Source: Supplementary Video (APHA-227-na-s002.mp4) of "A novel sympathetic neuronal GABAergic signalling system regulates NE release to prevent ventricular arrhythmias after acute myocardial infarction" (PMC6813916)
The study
The authors examine GABA signalling in sympathetic neurons of the rat superior cervical ganglion (SCG) and its relation to sympathetic activity and heart rhythm after myocardial infarction.

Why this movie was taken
It belongs to the calcium-imaging experiment on primary SCG neurons from foetal rats, used on day 7 of culture. There are three such videos: ATP (10 µM, used as a P2X7 receptor agonist); ATP plus muscimol (10 µM, GABA-A receptor agonist); and SR95531 (1 µM, GABA-A receptor antagonist) plus ATP plus muscimol. Which treatment this file shows is not certain. Single panel: the file opens with a transmitted-light view of the neurons and ends with red fluorescence. Red is Fura-Red AM, excited at 488 nm and collected at 625-725 nm; it works inversely, so brighter red means lower intracellular calcium and dimmer red means higher. Pictures were taken every 1 min, with results reported at 0 and 20 min. No scale bar or clock is visible in the two frames seen; the corner logo is from video software.

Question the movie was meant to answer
Does intracellular calcium in SCG neurons change over time under the applied drug or drugs, and if so, in which direction and in which cells?

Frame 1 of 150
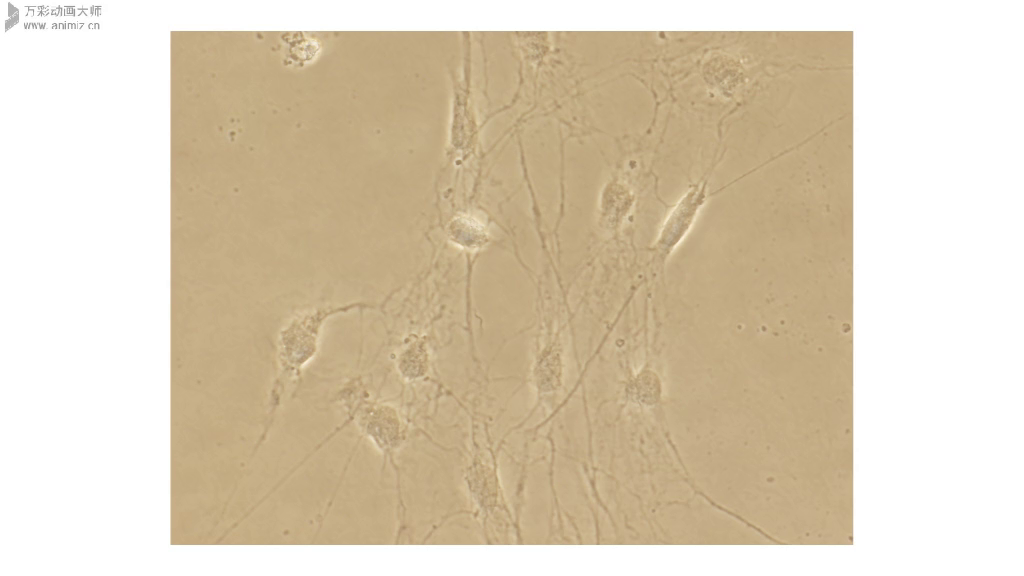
These are sympathetic neurons from the foetal rat superior cervical ganglion, grown for a week and now rewired into a sparse network. In the animal, such cells receive cholinergic input from the spinal cord and release noradrenaline onto targets that include the heart. Here they have lost that input, so the bath drug largely sets the stimulus. The study's two companion recordings are captioned with muscimol followed by ATP, and with SR95531, then muscimol, then ATP; this uncaptioned one is therefore, by elimination, probably ATP alone. ATP opens P2X receptors, including P2X7, letting in sodium and calcium; the resulting depolarisation can recruit voltage-gated calcium channels. GABA-A channels matter for comparison: in mouse SCG neurons chloride reverses near -15 mV (PMC5960682), so opening them can depolarise as well as shunt. Fura-Red should dim where calcium rises.

At this point the cells look established and largely intact: about a dozen granular cell bodies remain attached, and long, thin neurites cross and bundle between them, with one soma sending a process toward its neighbours. One phase-bright, rounded soma is probably a thicker neuron, and the slender spindle-shaped cell could be a Schwann-like or other non-neuronal cell, which may also carry P2X7. Transmitted light shows form only, so neither resting calcium nor a drug response can be read yet.

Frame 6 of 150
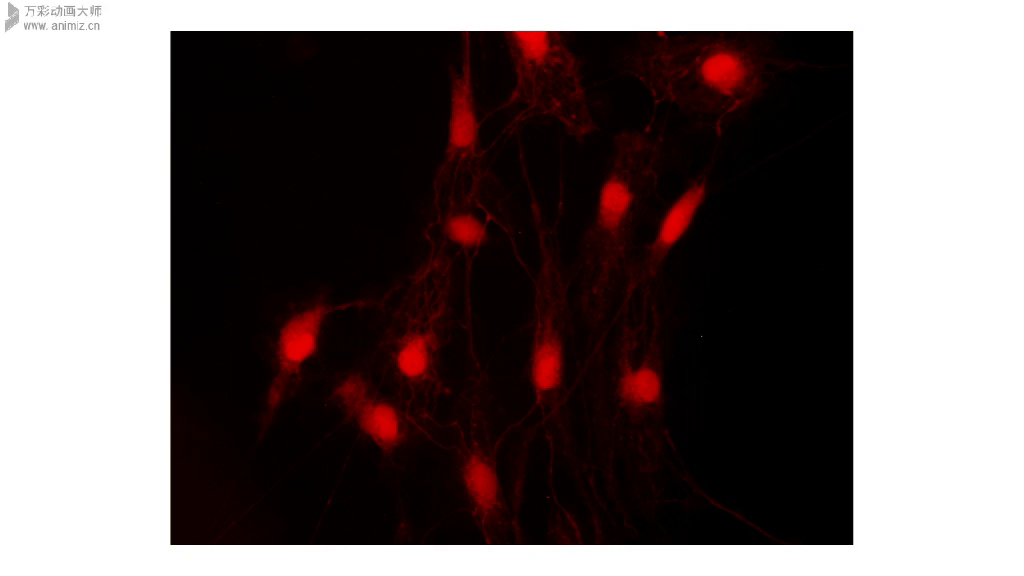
The neurons have taken up Fura-Red AM and kept it, so they have working esterases and intact membranes. The change since the last view is the switch to fluorescence, not a calcium response; this is the first calcium-sensitive view, and whether drug is already present isn't shown. Nearly every soma glows strongly, and the dye traces the neurites faintly because they hold little cytoplasm. The bright signal suggests fairly low calcium, but dye load and soma thickness also set it, so each cell is best judged against itself.

Within several somata a compact, rounded zone outshines the surrounding cytoplasm, probably the nucleus or the thickest part of the cell. The phase-bright rounded soma is dimmer than most, which thickness alone would not predict; it may have loaded less dye or hold more calcium. The spindle cell also loaded well, so its signal should not be assumed neuronal. One refractile, clumped cell at the culture's edge barely fluoresces and is probably dead or dying.

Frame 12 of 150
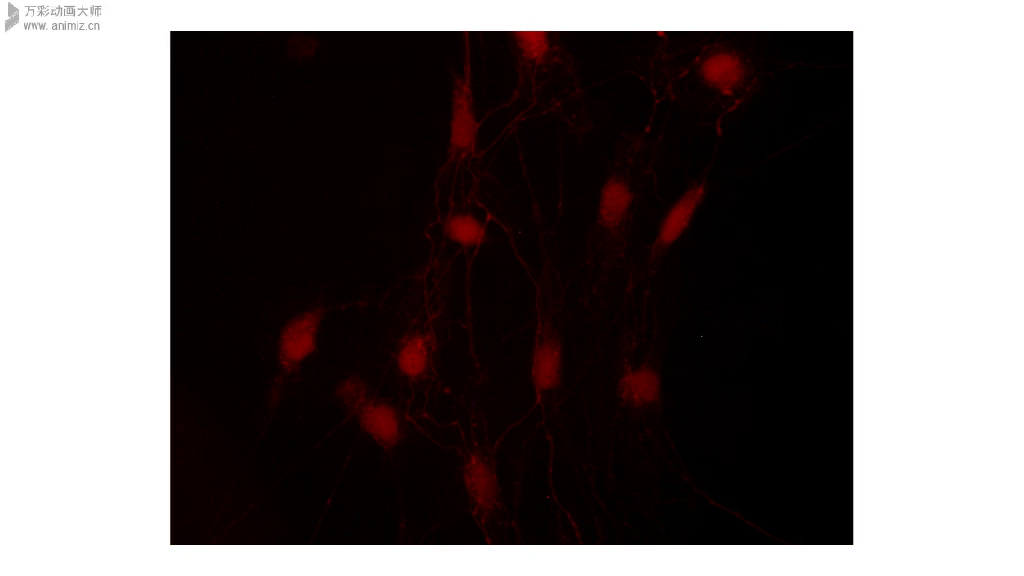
Calcium has probably risen across the culture: within one picture interval most somata lose about half their Fura-Red signal while keeping their shape and place. This is the direction expected if ATP opens P2X channels and depolarisation recruits voltage-gated calcium channels, though the frames do not show when drug was added. The spindle cell halves too, so the change is not confined to presumed neurons. The rounded soma that began dimmer falls least, by about 30%, which would fit calcium that was already higher or a weaker response.

The refractile, probably dead clump does the opposite: its faint signal about doubles, and the empty background does not darken. A weaker lamp or shorter exposure would have dimmed these as well, so the loss belongs to the living cells. Ordinary bleaching is also an unlikely sole cause: in the study's companion recordings, before ATP is added, cells lose on average under a tenth between pictures.

The bright central zones fade into the surrounding cytoplasm. If they are nuclei, calcium may be reaching them through nuclear pores, while the fine specks left around several somata are possibly dye trapped in organelles. Thin neurites lose less than broad processes, so a focus shift may add to the somatic loss and may also help brighten the clump.

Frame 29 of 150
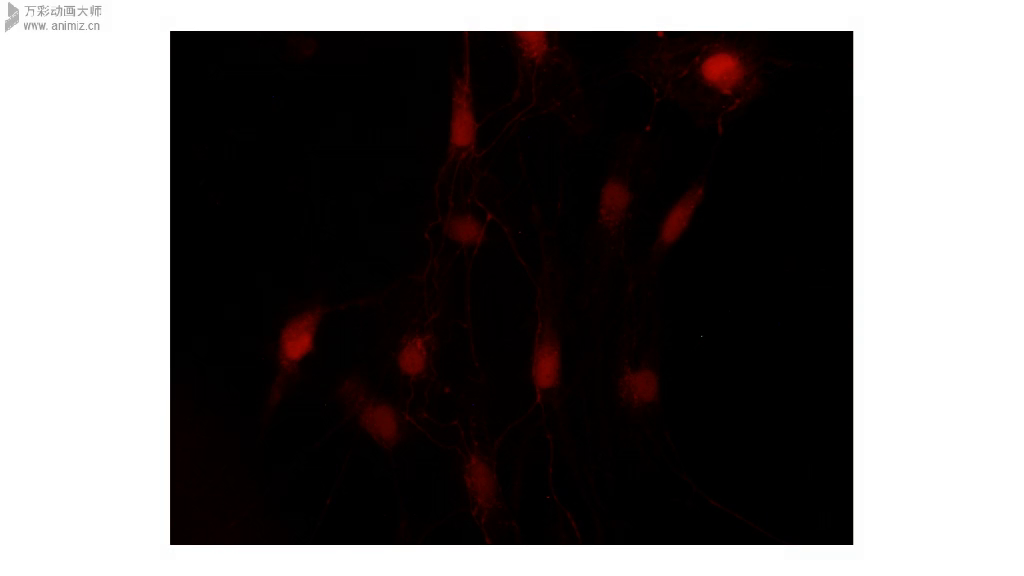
The culture no longer behaves as one. Calcium is probably falling back in a few cells while staying raised or still climbing in others. The large soma ringed by fine neurites, the outlying soma on the sparse side of the network and the soma at the lower end of the central neurite bundle regain Fura-Red signal first, by roughly a third to a half. The tapered upper soma brightens one picture later. Meanwhile the oval soma just below it keeps dimming, to little more than half its earlier level; several other cell bodies fall too, and the spindle cell loses about a fifth.

Bleaching or dye loss cannot brighten a cell, so those cannot be the whole story. Cells that recover may be extruding calcium through pumps and sodium-calcium exchange, or sequestering it in stores; those that do not may have more P2X entry or weaker clearance. This is a guess, because receptor levels are not shown.

In the last picture nearly every soma dims together, including the recovering ones, which give back part of their gain. The probably dead clump and the empty background darken with them. Dead cells would not share a calcium rise, so this final step is at least partly optical. The compact bright centres also returned as many thin neurites faded, so a focus shift toward some somata could mimic part of the recovery.

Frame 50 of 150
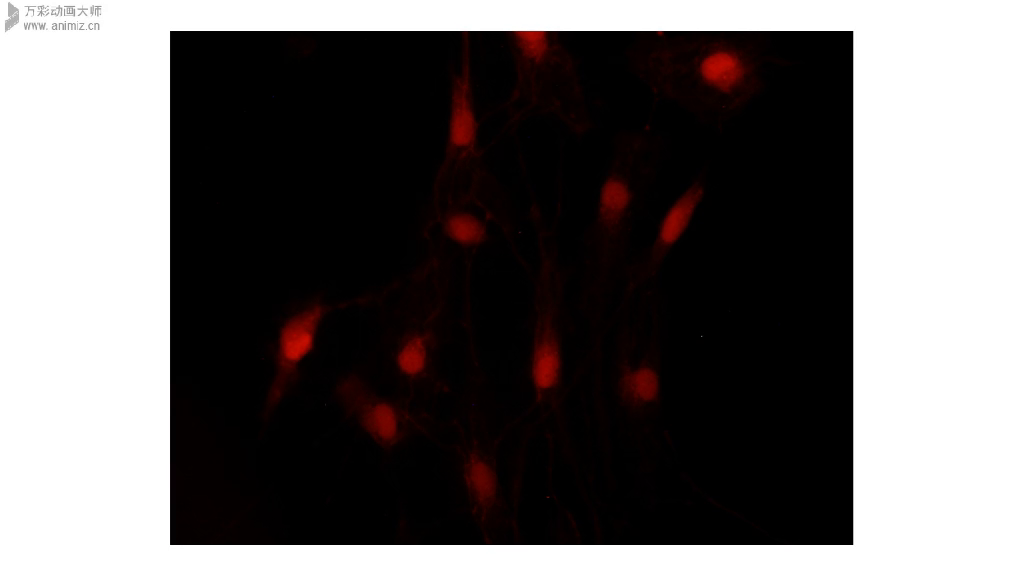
Almost every soma gains Fura-Red signal here, and nearly all of the gain comes in one step: the cells that had stayed dim, including the oval soma below the tapered one, the paired somata low in the network and the spindle cell, rise by about 30-50%, while the outlying, central and tapered somata that had already begun to recover rise again by about 15-25%. Only the large soma ringed by neurites stays level. This would fit calcium falling as pumps and exchangers catch up with entry, but the evidence is weak. Cells whose calcium had diverged would hardly clear it in the same interval. At the same step fine neurites around the somata fade and blur and the compact oval centres sharpen, while the probably dead clump dims slightly, so the lamp has not simply brightened. A focal plane moving up from the neurite layer into the cell bodies would do all of this.

The oval centres now have clear edges within dimmer, tapering cytoplasm, strengthening the case that they are nuclei. Nuclei lack bulky organelles and may simply hold more dye, so their brightness need not mean lower calcium. After the step, the somata hold or dim slightly, with no further recovery. The cell bodies stay attached, without obvious swelling or blebbing.

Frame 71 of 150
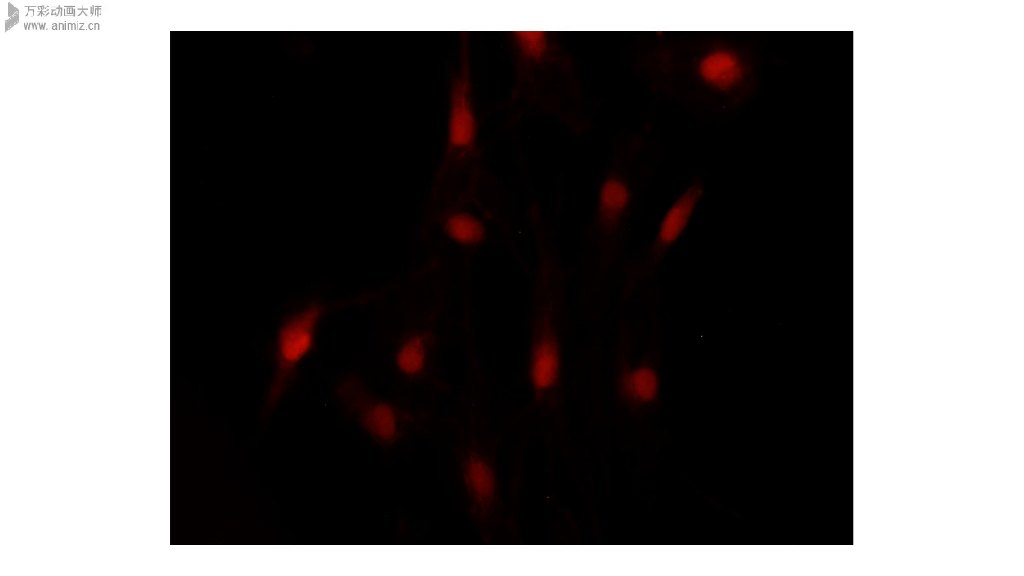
Somatic calcium probably changed little in most cells over this interval: the majority of cell bodies hold their Fura-Red signal or lose about a tenth, and none recovers anew. The paired somata low in the network lose more, about a fifth to a quarter, while the tapered soma and the one near the lower end of the spindle cell's process keep theirs. A slow calcium rise could cause the dimming, and uneven loss would fit cells that clear calcium differently, but bleaching, dye leak or uneven focus could do it too. Pictures a minute apart would miss the seconds-long transients that accompany firing, so the neurons need not be silent.

The fine neurites lose around 40% of their contrast together, in one step, and blur while most somata barely change. Calcium entry confined to neurites could dim them but would not blur them, so a further focus shift is the likelier cause, and neurite calcium cannot be read here.

If ATP is present, P2X7 need not be the main route: in other work P2X7 has unusually low affinity for ATP (PMC10814008), whereas rat P2X2 is half-activated near 9 µM (PMC7237442).

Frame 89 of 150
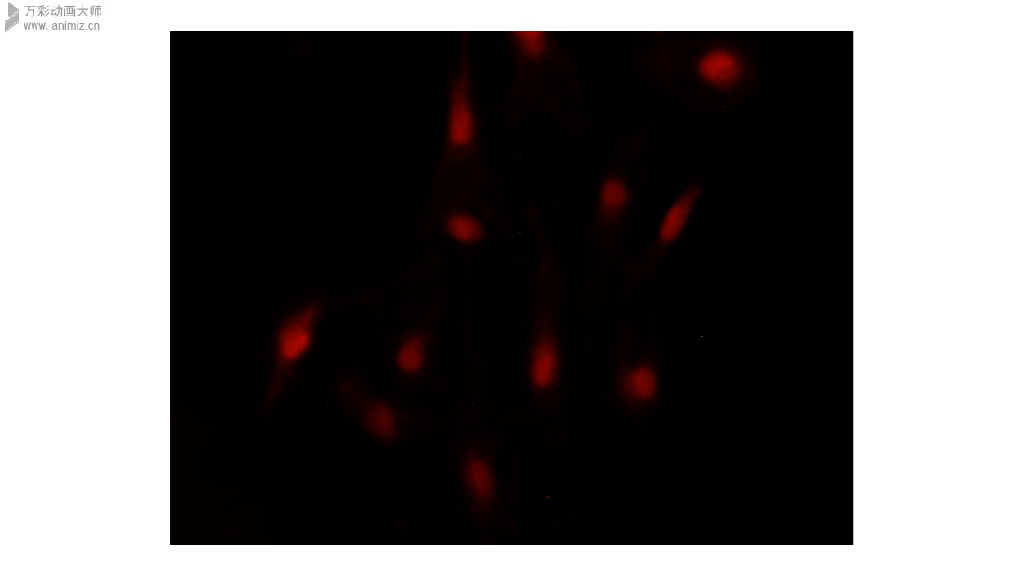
The neurons show no shared new calcium response here: most somata, the spindle cell included, lose about 5-10% of their Fura-Red signal, gradually. The losses are not quite in step. One of the lower paired somata loses about a quarter, its partner somewhat more than a tenth, and the soma near the lower end of the spindle cell's process loses nothing. A sustained small calcium rise in some cells would give this direction, but slow bleaching, dye leak and slight local defocus are at least as likely: in the companion SR95531 recording, cells lose about a fifth of their signal over a dozen or so pictures before any ATP is added. The remaining fine neurites drop again in one step and blur, too faint to read for calcium.

The lack of a second wave would fit a settled balance between entry and clearance. If ATP is present, its drive may also be waning, since in other preparations ectonucleotidases degrade ATP and many P2X receptors desensitise; neither is shown here. No soma abruptly loses its dye, swells or blebs, so the cells give no sign of membrane rupture or of the large P2X7-linked permeability seen in some cells at high ATP. That does not exclude ordinary P2X7 cation currents.

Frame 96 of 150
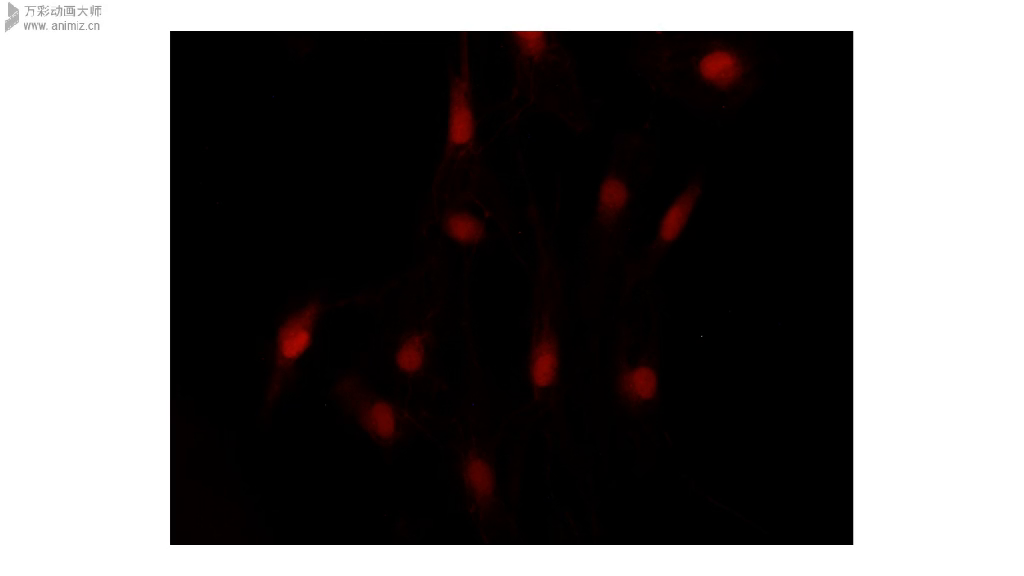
The neurons have kept their neurite network and the dye inside it. Fine processes reappear between the tapered and oval somata, and one runs from the small soma toward its lower neighbour. So many processes regaining signal and sharpening together, while most somata barely change, points to focus returning toward the neurite layer rather than calcium falling in the processes. It supports the focus explanation for their earlier loss and argues against neurite degeneration or complete dye leak.

Somatic calcium probably stays near its recent level. One of the lower paired somata brightens late, but its nucleus-like centre also sharpens, so calcium extrusion in that cell alone would be a weak reading.

This refocusing costs the somata little signal, so focus alone looks a less complete explanation for the large early dimming, which strengthens the case for a calcium rise then. The early shift may have been larger, however, and dye loss could still have contributed.

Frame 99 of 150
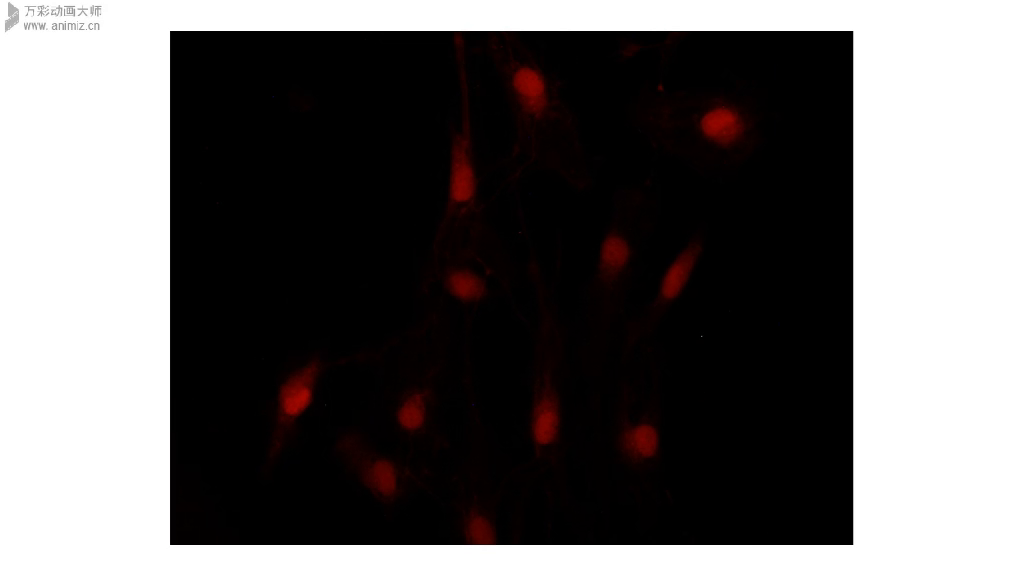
The neurons show no clear calcium response here. The somata, including the spindle cell, keep nearly the same Fura-Red signal, so calcium entry and clearance probably remain close to balance. The whole network moves as one, with the spacing between cells and their shapes preserved. The cells have not migrated or contracted; the dish or stage has shifted, so any calcium trace taken from fixed positions would show false rises and falls. A hand touching the dish or a bath addition could cause this, but neither is shown, and no calcium wave follows yet.

The shift brings the cell at the upper edge fully into view: its bright, nucleus-like oval sits in dimmer cytoplasm that spreads into a thin sheet. Such a flat form could belong to a spread neuron or a non-neuronal cell, so without a neuronal marker its calcium should not be assumed neuronal. The fine processes between the tapered and oval somata persist, so their link survived the move.

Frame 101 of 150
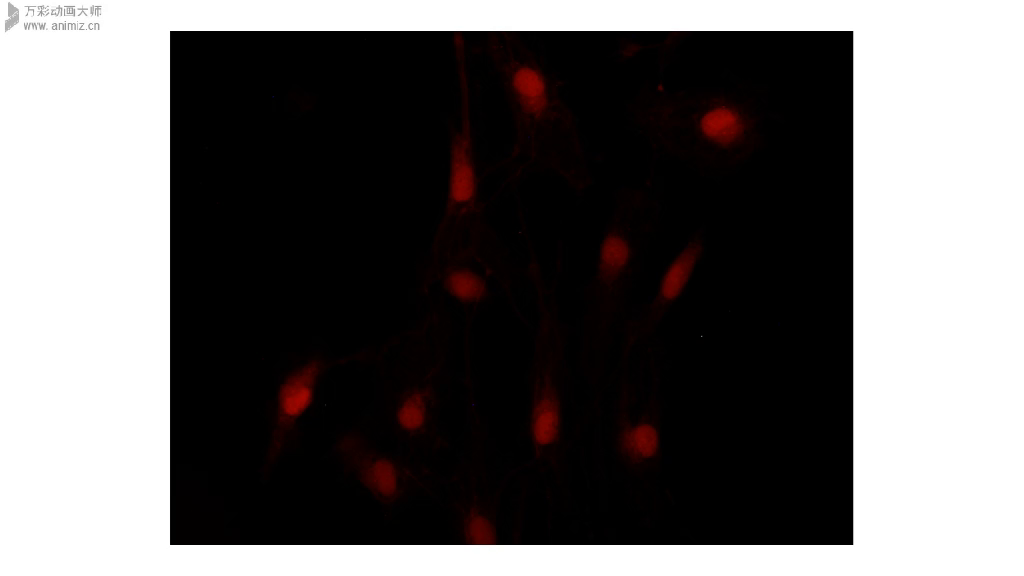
The system has not visibly changed. Every soma, the spindle cell included, keeps the same Fura-Red signal, shape and position to within a few per cent, and this is almost certainly the same picture as the one just after the dish moved, held on screen. It therefore adds no new moment at which a calcium wave could have shown. The thin neurites, such as the process running from the oval soma down toward the soma at the lower edge and the faint strands between the tapered soma and the uppermost one, look a little clearer only because the video redraws the held picture more finely, so their calcium has not fallen and the focus has not moved.

What the clearer view does show is that these long connections kept dye and continuity through the displacement, although it cannot show whether they form working synapses. In other cultures, mechanical disturbance can make cells release ATP and raise calcium in their neighbours; whether that happens here must wait for the next picture.

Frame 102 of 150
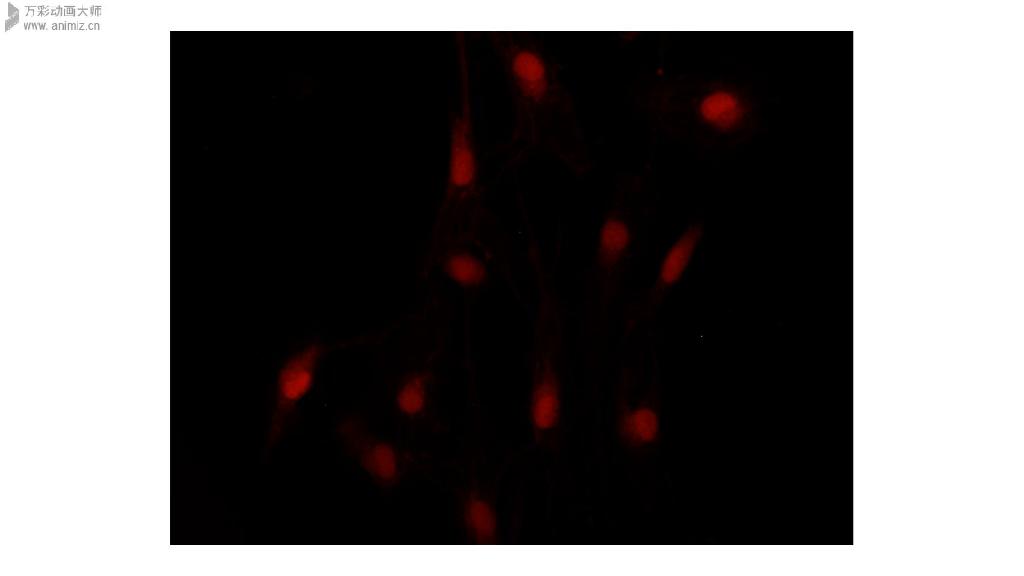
The cells show no new calcium response: nearly every soma, including the spindle cell, keeps its Fura-Red signal to within about 5%, so calcium entry and clearance probably remain near balance. One of the lower paired somata loses about a tenth, which alone is too little to read. The network moves together again, this time back by less than a third of the earlier displacement, while cell spacing and shapes hold. Migration or contraction would not carry separate cells equally, and tiny specks stay fixed as the cells pass them, so the culture has shifted relative to the camera. The two disturbances have still not been followed by a visible calcium wave, although a brief transient between pictures could be missed.

The soma at the lower edge comes further into view and looks intact, with its bright, nucleus-like centre in dimmer cytoplasm. Fine processes between the tapered and oval somata, and below the oval one, persist essentially unchanged, so neither a focus change nor calcium entry confined to the neurites is needed here.

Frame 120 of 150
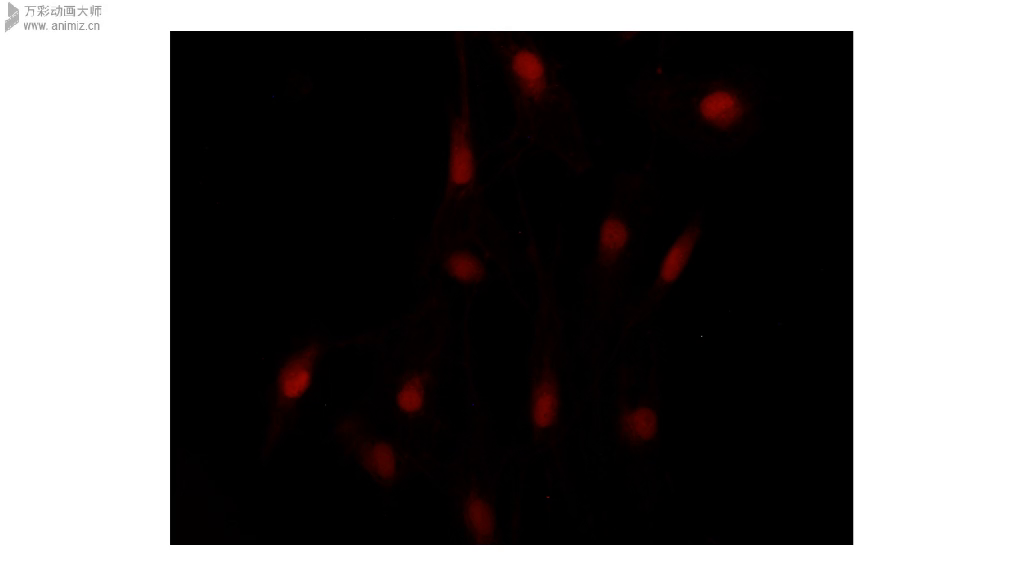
The neurons show no delayed calcium wave shared across the culture after the two disturbances. Most somata lose signal slowly, from almost nothing in the spindle cell to about a fifth in the soma at the lower end of the central neurite bundle. If either disturbance was a drug addition, it has set off no large, lasting calcium change in the culture. P2X entry normally starts within seconds, so a sustained response should have appeared by now, though desensitised receptors or fast clearance could hide a brief one.

The slow loss again fits bleaching or dye leak at least as well as a small calcium rise. One cell departs from it: the soma near the lower end of the spindle cell's process holds its signal for most of the interval, then loses about a fifth in the last picture, whereas the small soma of the lower pair loses nothing. An abrupt calcium rise in that single cell would look like this, but its nucleus-like centre softens in the same picture, so a local focus change is at least as likely.

The fine process below the oval soma fades but remains traceable. The cells keep their shapes and dye, with no sign of membrane rupture.

